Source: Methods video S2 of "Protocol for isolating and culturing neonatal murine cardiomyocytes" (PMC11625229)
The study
The authors give a protocol for isolating heart cells from newborn (postnatal day 0-1) C57BL/6N mice, using collagenase A and pancreatin with slow magnetic stirring inside a cell culture incubator, then growing the cells on gelatin-coated polystyrene plates. Without an optional enrichment step, the culture is a mixture of cardiomyocytes and stromal cells.

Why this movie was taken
It documents the state of the cultured cells two days after seeding, at the end of the adhesion period. No drug treatment or genetic change is described. It is a single transmitted-light view (it looks like phase contrast, though the paper does not say) at 20X magnification. There is no fluorescent marker, and no labels identify individual cells. No clock or scale bar is visible in the supplied frames, and the frame interval and playback speed are not stated.

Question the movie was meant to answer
What activity, if any, do the cells show at this stage of culture, and where in the field is it seen?

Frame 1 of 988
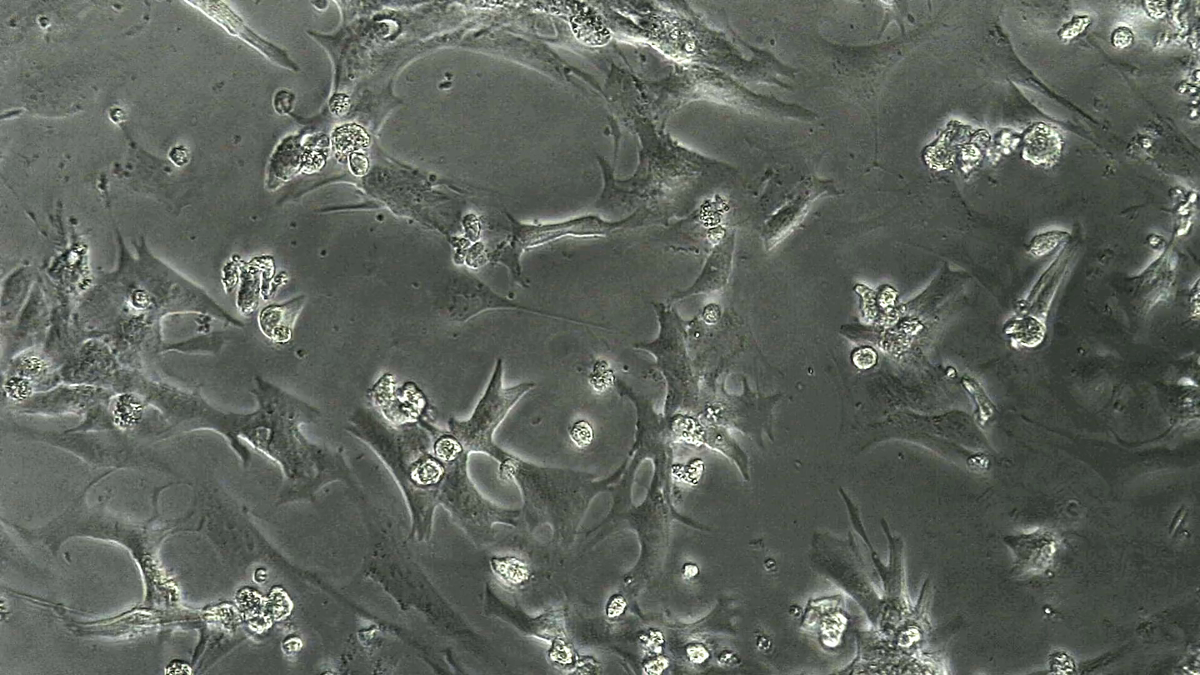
These are newborn mouse heart cells two days after being freed from the tissue and seeded on gelatin. The culture mixes cardiomyocytes with stromal cells, mostly fibroblasts in such preparations. In other work, neonatal cardiomyocytes re-attach, rebuild myofibrils and start beating without nerve input: membrane currents and calcium release from the sarcoplasmic reticulum set the rhythm, calcium binding to troponin lets myosin pull on actin, and gap junctions pass the excitation to coupled neighbours. The movie asks whether any of this has returned, and whether contacting cells act together.

Adhesion has clearly succeeded for many cells, which have flattened and sent out pointed arms that join into strands and arches around bare substrate. Their concave, bowed edges suggest cells held under tension between discrete anchor points. The thicker, darker-bodied, branched cells in these networks are probably cardiomyocytes, and the thin, faint, widely spread ones probably fibroblasts, but shape alone cannot settle identity. Rounded, refractile, granular cells sit singly or in clumps, many on top of spread cells; they are probably unattached or dying cells left from the digestion, though some could still be viable. A single frame cannot show contraction, so activity remains open; the connected strands are where shared beating would be mechanically easiest to see.

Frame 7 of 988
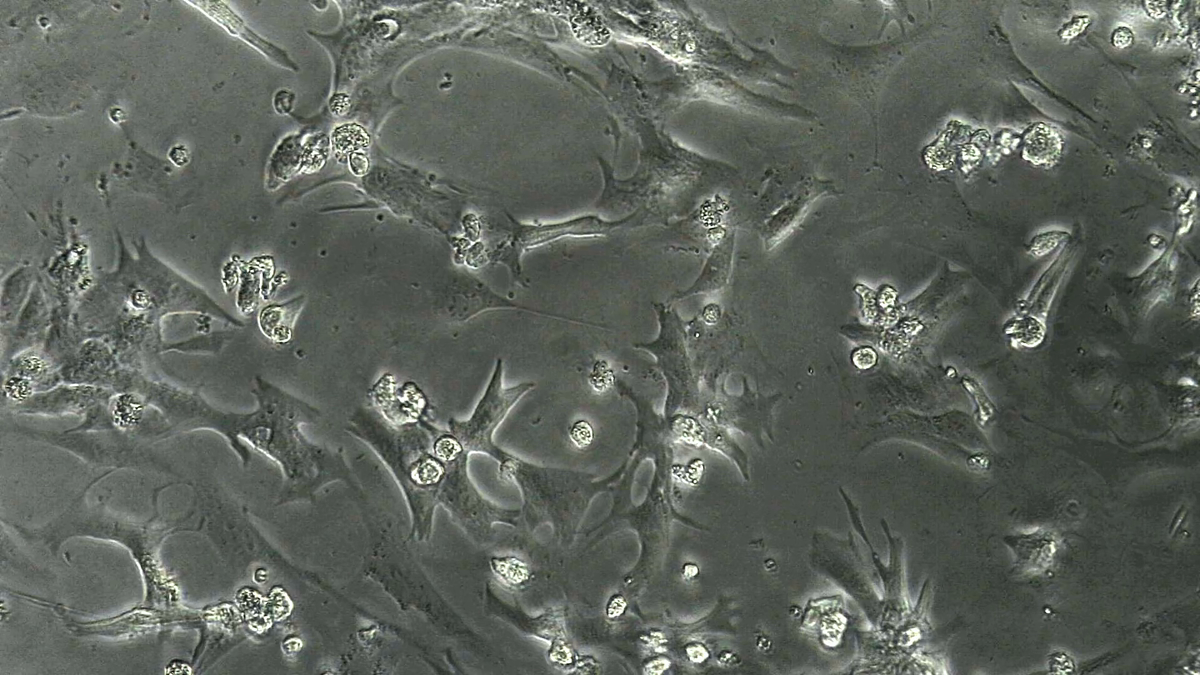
The culture is already active: the first frames catch one beat ending and two others beginning. At the right margin, below the upper-right cluster, a strand of granular cells relaxes from a shortened state. By the latest frame the group of rounded cells at the lower edge, just left of the spiky fan, has started to move, and the right limb of the central network and the cells ringing the large oval bare space stir with it. Motion that starts this quickly, in connected cells but not everywhere, fits calcium-driven shortening of cardiomyocytes carrying their passengers. Stage movement or a recording blur should have shifted the whole field.

The lone rounded cell on bare substrate and the cluster of rounded cells at the upper right do not move, and the anchored tips of the spread cells hold their positions. A full out-and-back cycle has not yet been seen at the lower edge, so beating there is likely but not yet shown.

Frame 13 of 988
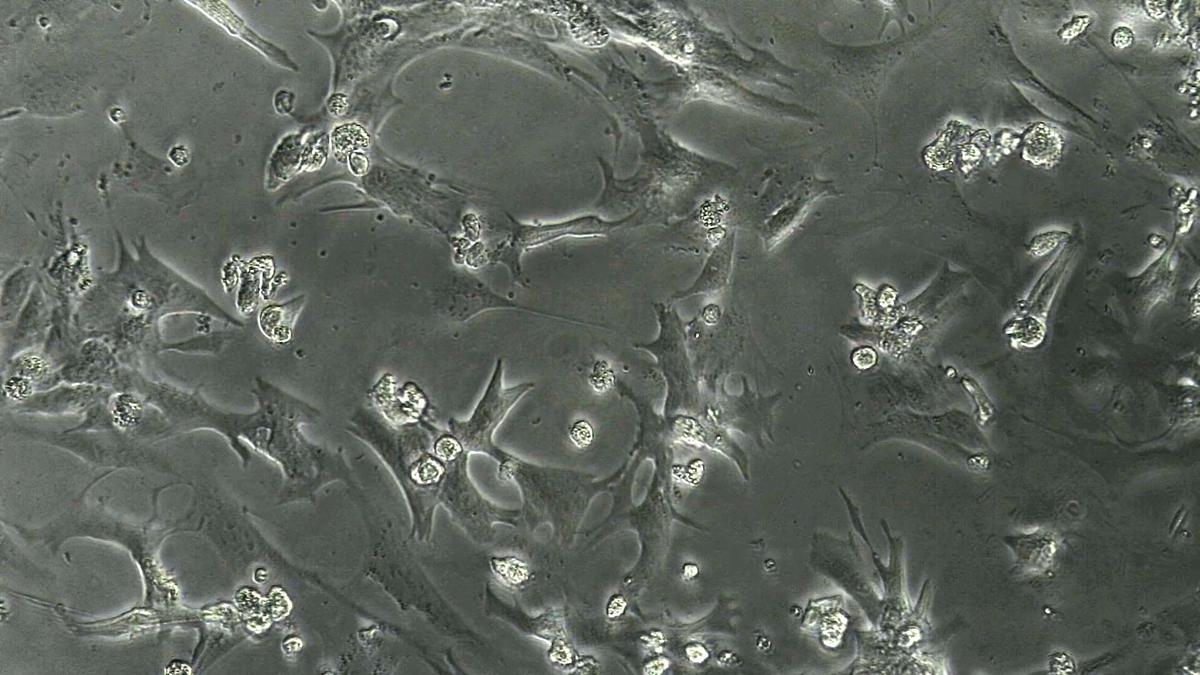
Two networks contract and begin to relax in this short stretch. At the lower edge the rounded cells are carried inward by about an eighth of a rounded cell's width and those on the other side move toward them, so the cell beneath is truly shortening. The fan beside it, the right limb of the central network and the cell bearing the forked arms move in the same beat, peaking around frames 9 to 11. Cells that are physically joined are therefore contracting together, as expected if excitation passes through gap junctions, although electrical activity is not recorded here.

The ring of cells around the large oval bare space makes its own larger contraction, peaking near frame 11. The taut bridge on its border shifts slightly with it, while the forked arms' tips stay anchored. By frame 13 both networks are partly relaxed, and the cells at the left edge are just starting to shorten. The lone rounded cell does not move, which rules out a whole-field shift.

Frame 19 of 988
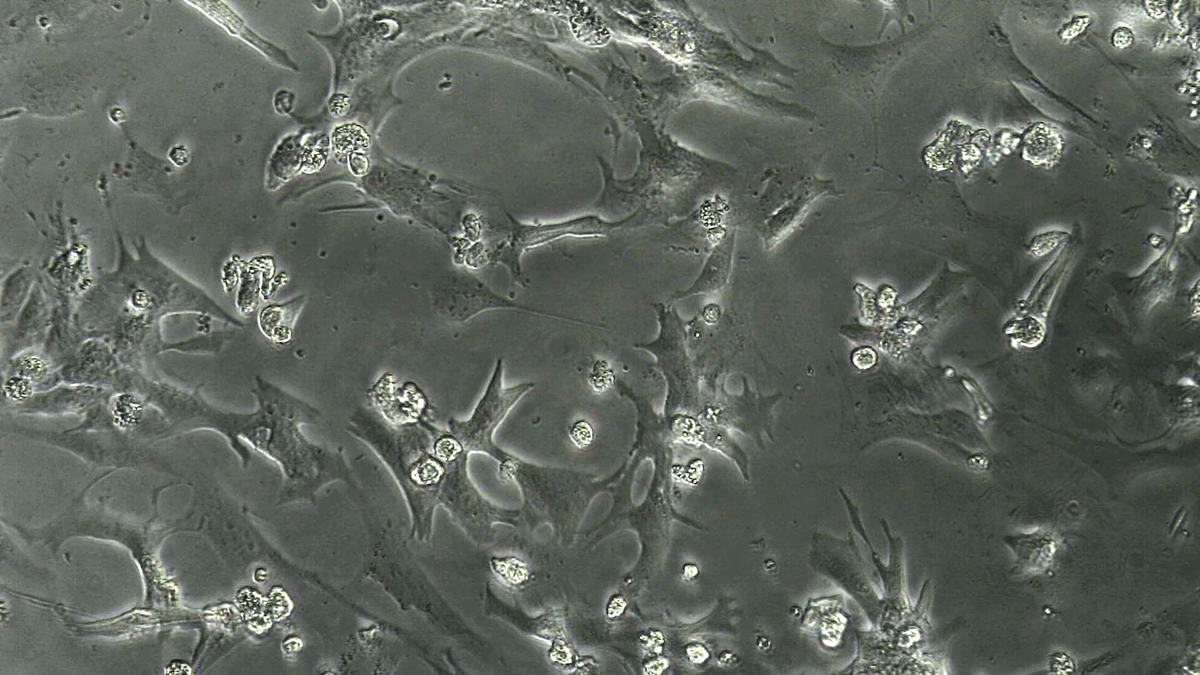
Relaxation and new contractions overlap, because different parts of the culture are at different phases of the beat. The lower-edge cells, the right limb of the central network and the ring around the oval bare space return nearly to their starting positions. The settling of granular cells on the right limb is this relaxed phase, when calcium is pumped back into the sarcoplasmic reticulum and the myofilaments let go.

The sheet at the left edge, with the strands and rounded cells at the lower left, peaks at about frame 15 and is almost relaxed by frame 19. Its cells draw toward a common centre, the pattern of active shortening. The broad spread cell to the right of the central network contracts next, peaking near frame 17: its slender refractile passenger and the rounded cells clustered on it are all pulled toward its middle. A small angular cell below it makes a weaker movement at the same time. These delays of several frames between groups could be slow conduction or separate pacemakers; a single cycle cannot tell which.

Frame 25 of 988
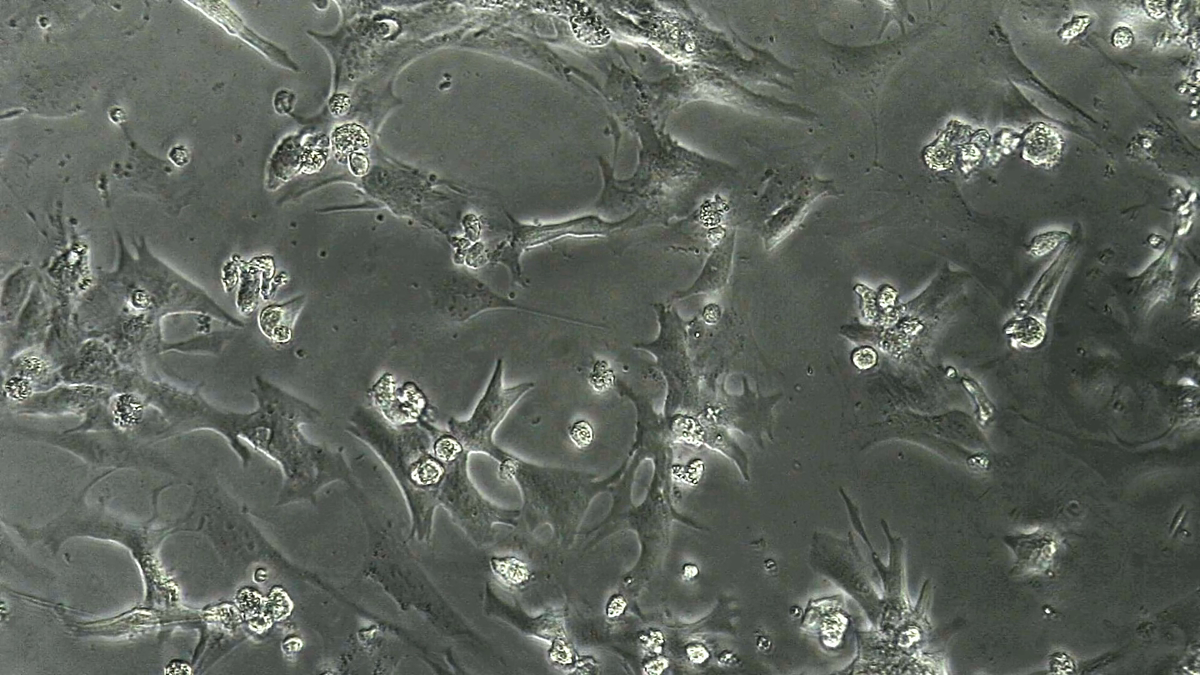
Most of the culture is in the rest between beats. The central network, the ring around the oval bare space and the left-edge sheet are back at their relaxed positions, so their contractions were fully reversed. The slight shift of the slender refractile cell beside the broad spread cell is the tail of that cell's relaxation.

The right-margin strand is the exception: it shortens again from about frame 21, reaches its peak near frame 23 and is still partly contracted at frame 25. Having been seen relaxing in the first frames, it is the first group to begin a repeat. It contracts while the central networks are resting. The elongated cell near the upper-left edge is also shortening. This out-of-phase activity suggests that the field holds more than one pacemaker, but repeats elsewhere are needed to exclude a fixed conduction delay.

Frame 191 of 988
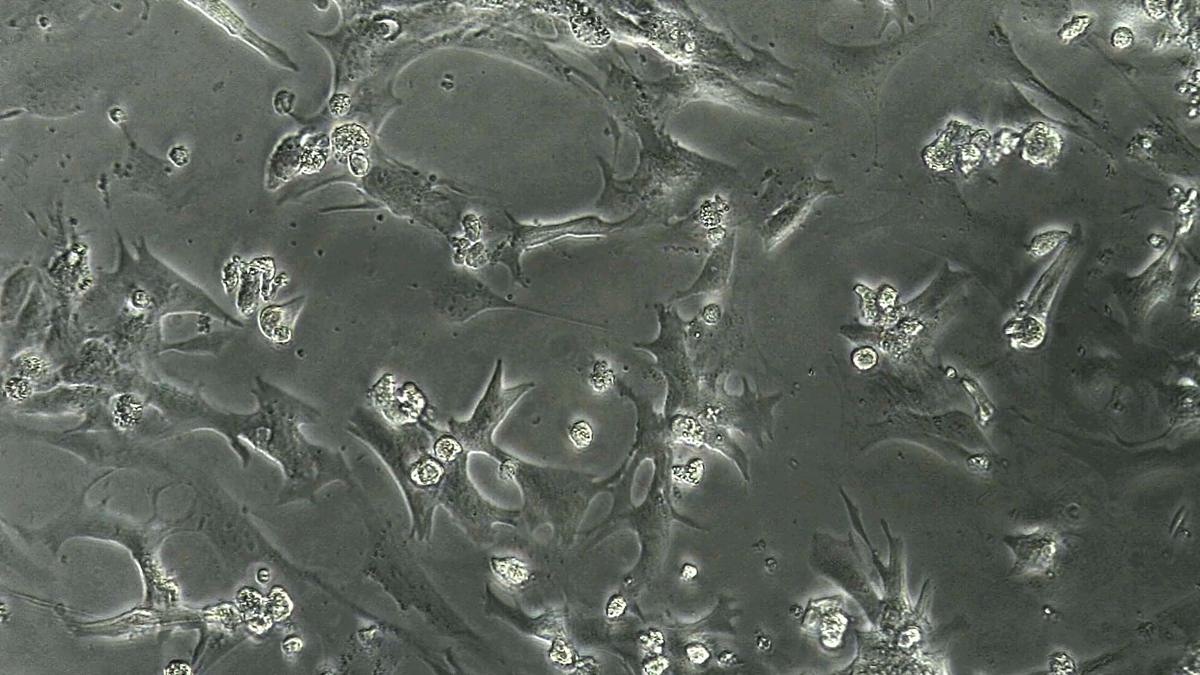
Rhythmic beating is now established in at least five groups of cells, each with its own pace. Between frames 25 and 191 the central network with the lower-edge cells and fan contracts seven times, the ring around the oval bare space seven times, the right-margin strand seven, the left-edge sheet nine, and the broad spread cell only six. Members of a group keep the same beat count and timing, whereas the timing between groups keeps changing. A single wave crossing the field would keep fixed delays, so these are probably independent pacemakers in patches that are coupled internally but not to each other.

At frame 191 most groups are resting and the left-edge sheet is just relaxing. The architecture is the same as before: the arms keep their anchorage and the isolated cell with the long thin process neither advances nor retracts, so each contraction is fully reversed. The lone rounded cell again shows no beat, and serves as a still reference.

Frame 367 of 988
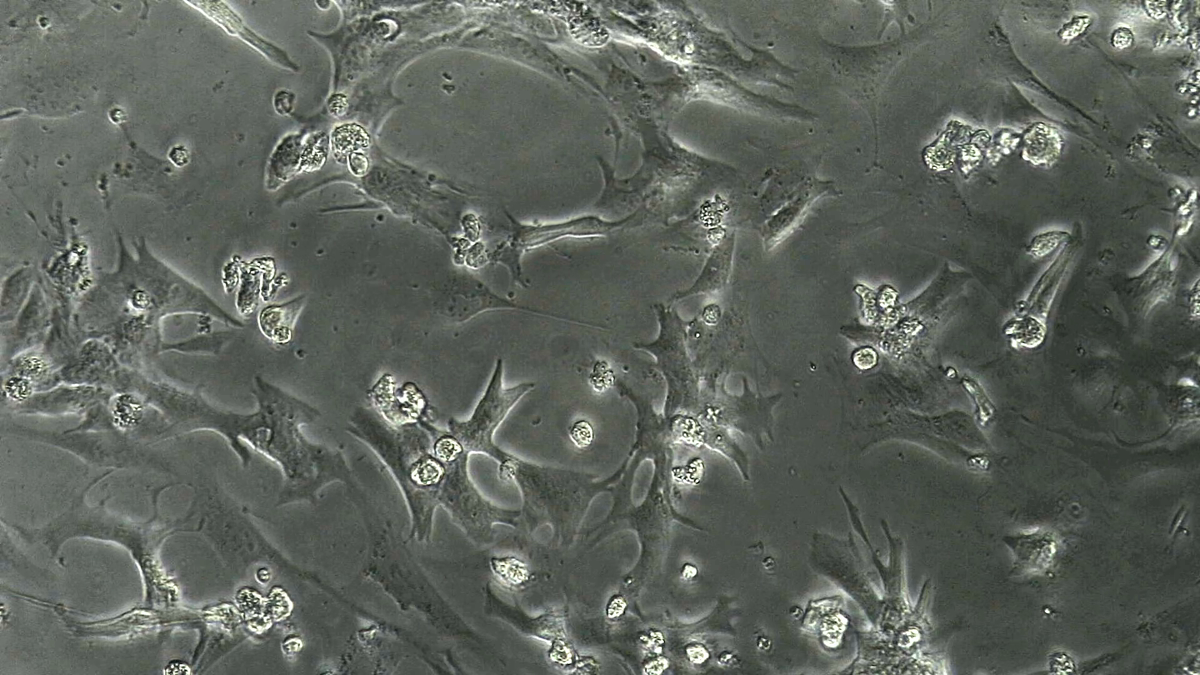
All the beating groups keep going, and frame 367 itself falls at a contraction of the ring around the oval bare space. Since frame 191 the central network and lower-edge cells have contracted eight times, the ring nine, the right-margin strand eight, the left-edge sheet nine and the broad spread cell five. The central network is relaxed in the latest frame, so its right limb looks quiet there only because of the phase. The elongated cell carrying a rounded body, near the upper-right cluster, gives one isolated twitch at about frame 347, so some cells are excitable but rarely fire.

The rounded cell alone in the bare space beside the network has kept its place across this long gap. A freely floating cell would probably have drifted, so it is likely held by at least weak contacts with the gelatin, and "unattached" in the first note was too strong for cells like this. Weak tethering does not show that it is viable or will spread.

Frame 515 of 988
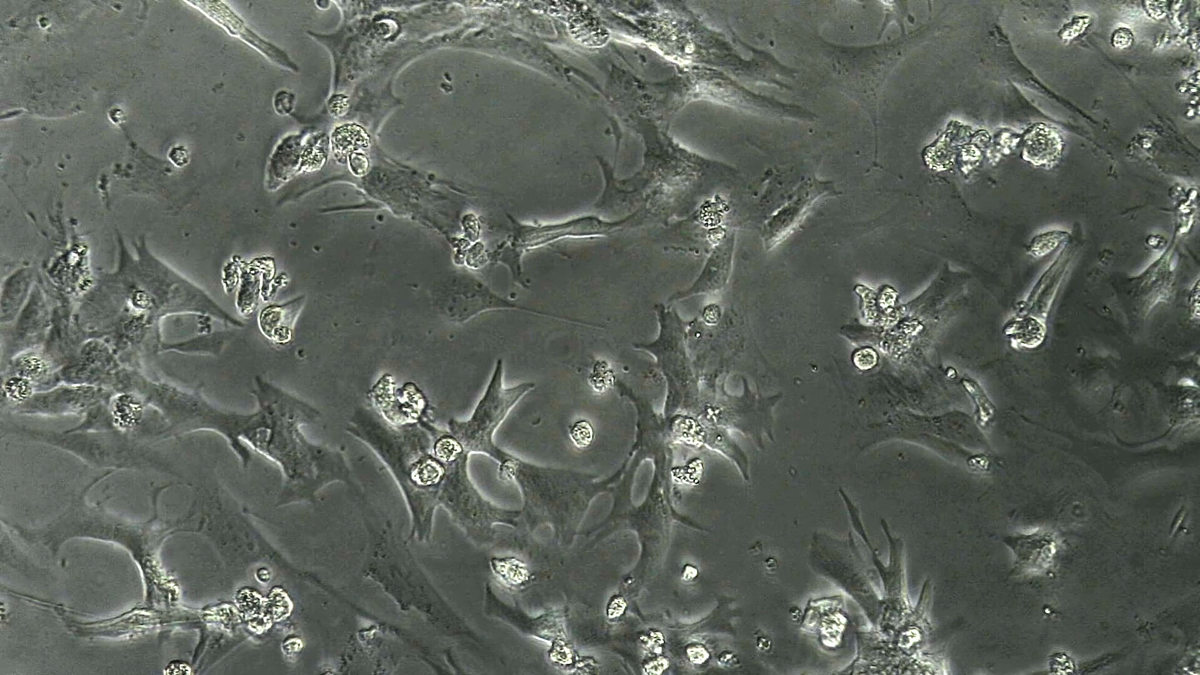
The culture goes on beating in separate groups, with no sign that they are merging into one rhythm. Between frames 367 and 515 the left-edge sheet contracts eight times, the right-margin strand seven, the central network with the lower-edge cells six, and the ring around the oval bare space and the broad spread cell five each. At frame 515 the ring is near a peak and the left-edge sheet is partly contracted, while the central network, the broad spread cell and the right margin are relaxed. A rounded cell at the end of the upper-right cluster also twitches, in an irregular rhythm of its own, while the rest of that cluster stays still.

The cell with the long thin process has the same reach. In other work, fibroblast-like protrusions usually extend or retract over minutes to hours, whereas a heartbeat takes a fraction of a second to a few seconds. Stable protrusions alongside many heartbeats fit a short, roughly real-time recording, so the unchanged network says little about migration or remodelling.

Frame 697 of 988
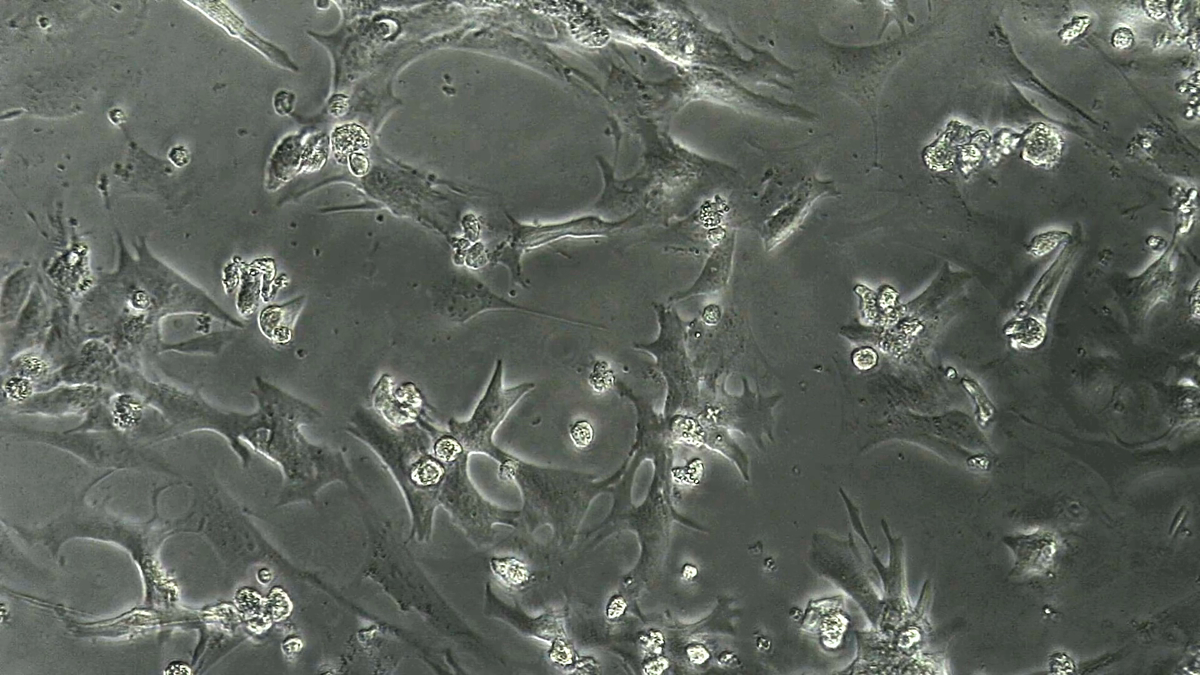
Each group keeps its own beat, and the softening of the granular cells on the right limb is a real contraction of the central network. That network, including the lower-edge cells, contracts seven times between frames 515 and 697; the ring around the oval bare space contracts eight times, the left-edge sheet nine, the broad spread cell six and the right margin seven. In the latest frames the ring and the left-edge sheet are contracting while the central network rests. The taut bridge is drawn slightly with each ring beat, whereas the tips of the forked arms hardly move, so firm anchorage hides much of the pull at the edges.

The solitary rhythms are less stable. The rounded cell at the end of the upper-right cluster speeds up from about frame 597, to one beat every 18 to 22 frames from earlier gaps of 26 to 50. The elongated cell near the upper-left edge falls silent after about frame 621. Such drift would fit a pacemaker set by very few cells, without coupled neighbours to average out its fluctuations.

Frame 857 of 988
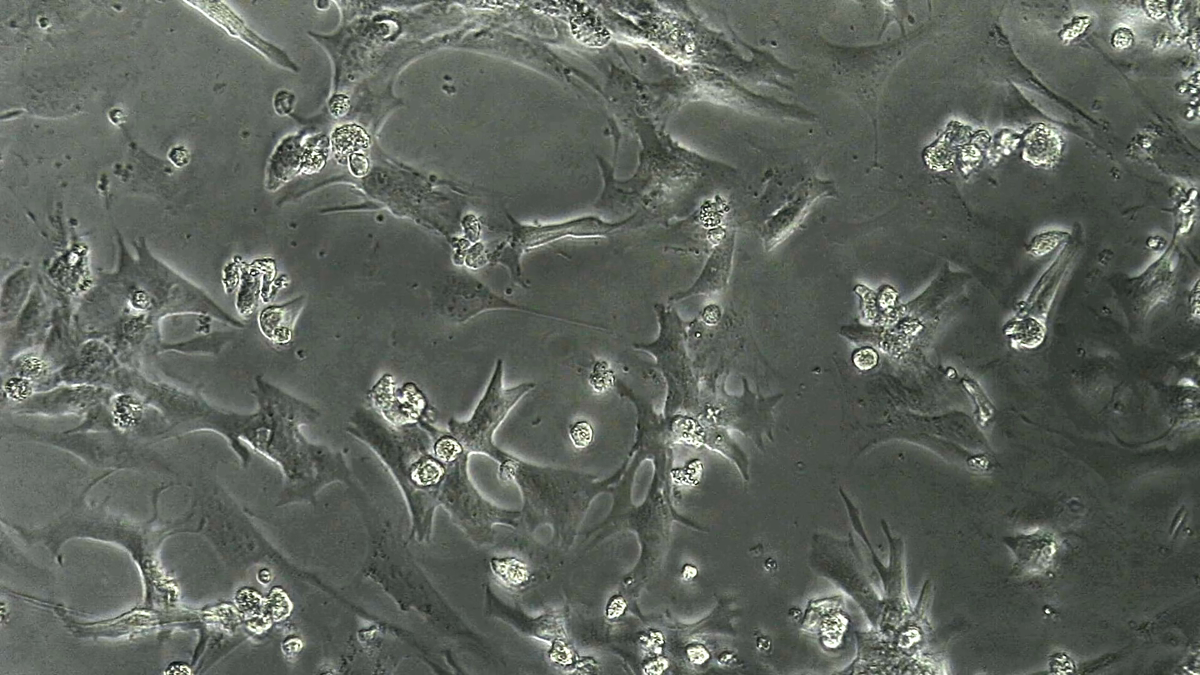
The five main groups beat throughout this interval, still out of step with one another. Between frames 697 and 857 the left-edge sheet and the ring around the oval bare space contract eight times each, the central network with its lower-edge cells seven, the right margin seven and the broad spread cell five. At frame 857 the left-edge sheet is contracted, the ring has nearly relaxed, and the central network is at rest, its last beat having come near frame 841. The granular cells on the right limb soften and sharpen because that beat carries them and relaxation returns them.

The rounded cell at the end of the upper-right cluster reaches its fastest pace, one twitch every 14 to 20 frames until about frame 797, then slows. The elongated upper-left cell manages only two beats. Because neighbouring groups do not change pace with either cell, a shared cause such as a temperature change in the medium is less likely than changes inside those cells. Anchor points match those at frame 697, so the contractions neither loosen adhesions nor leave lasting shortening.

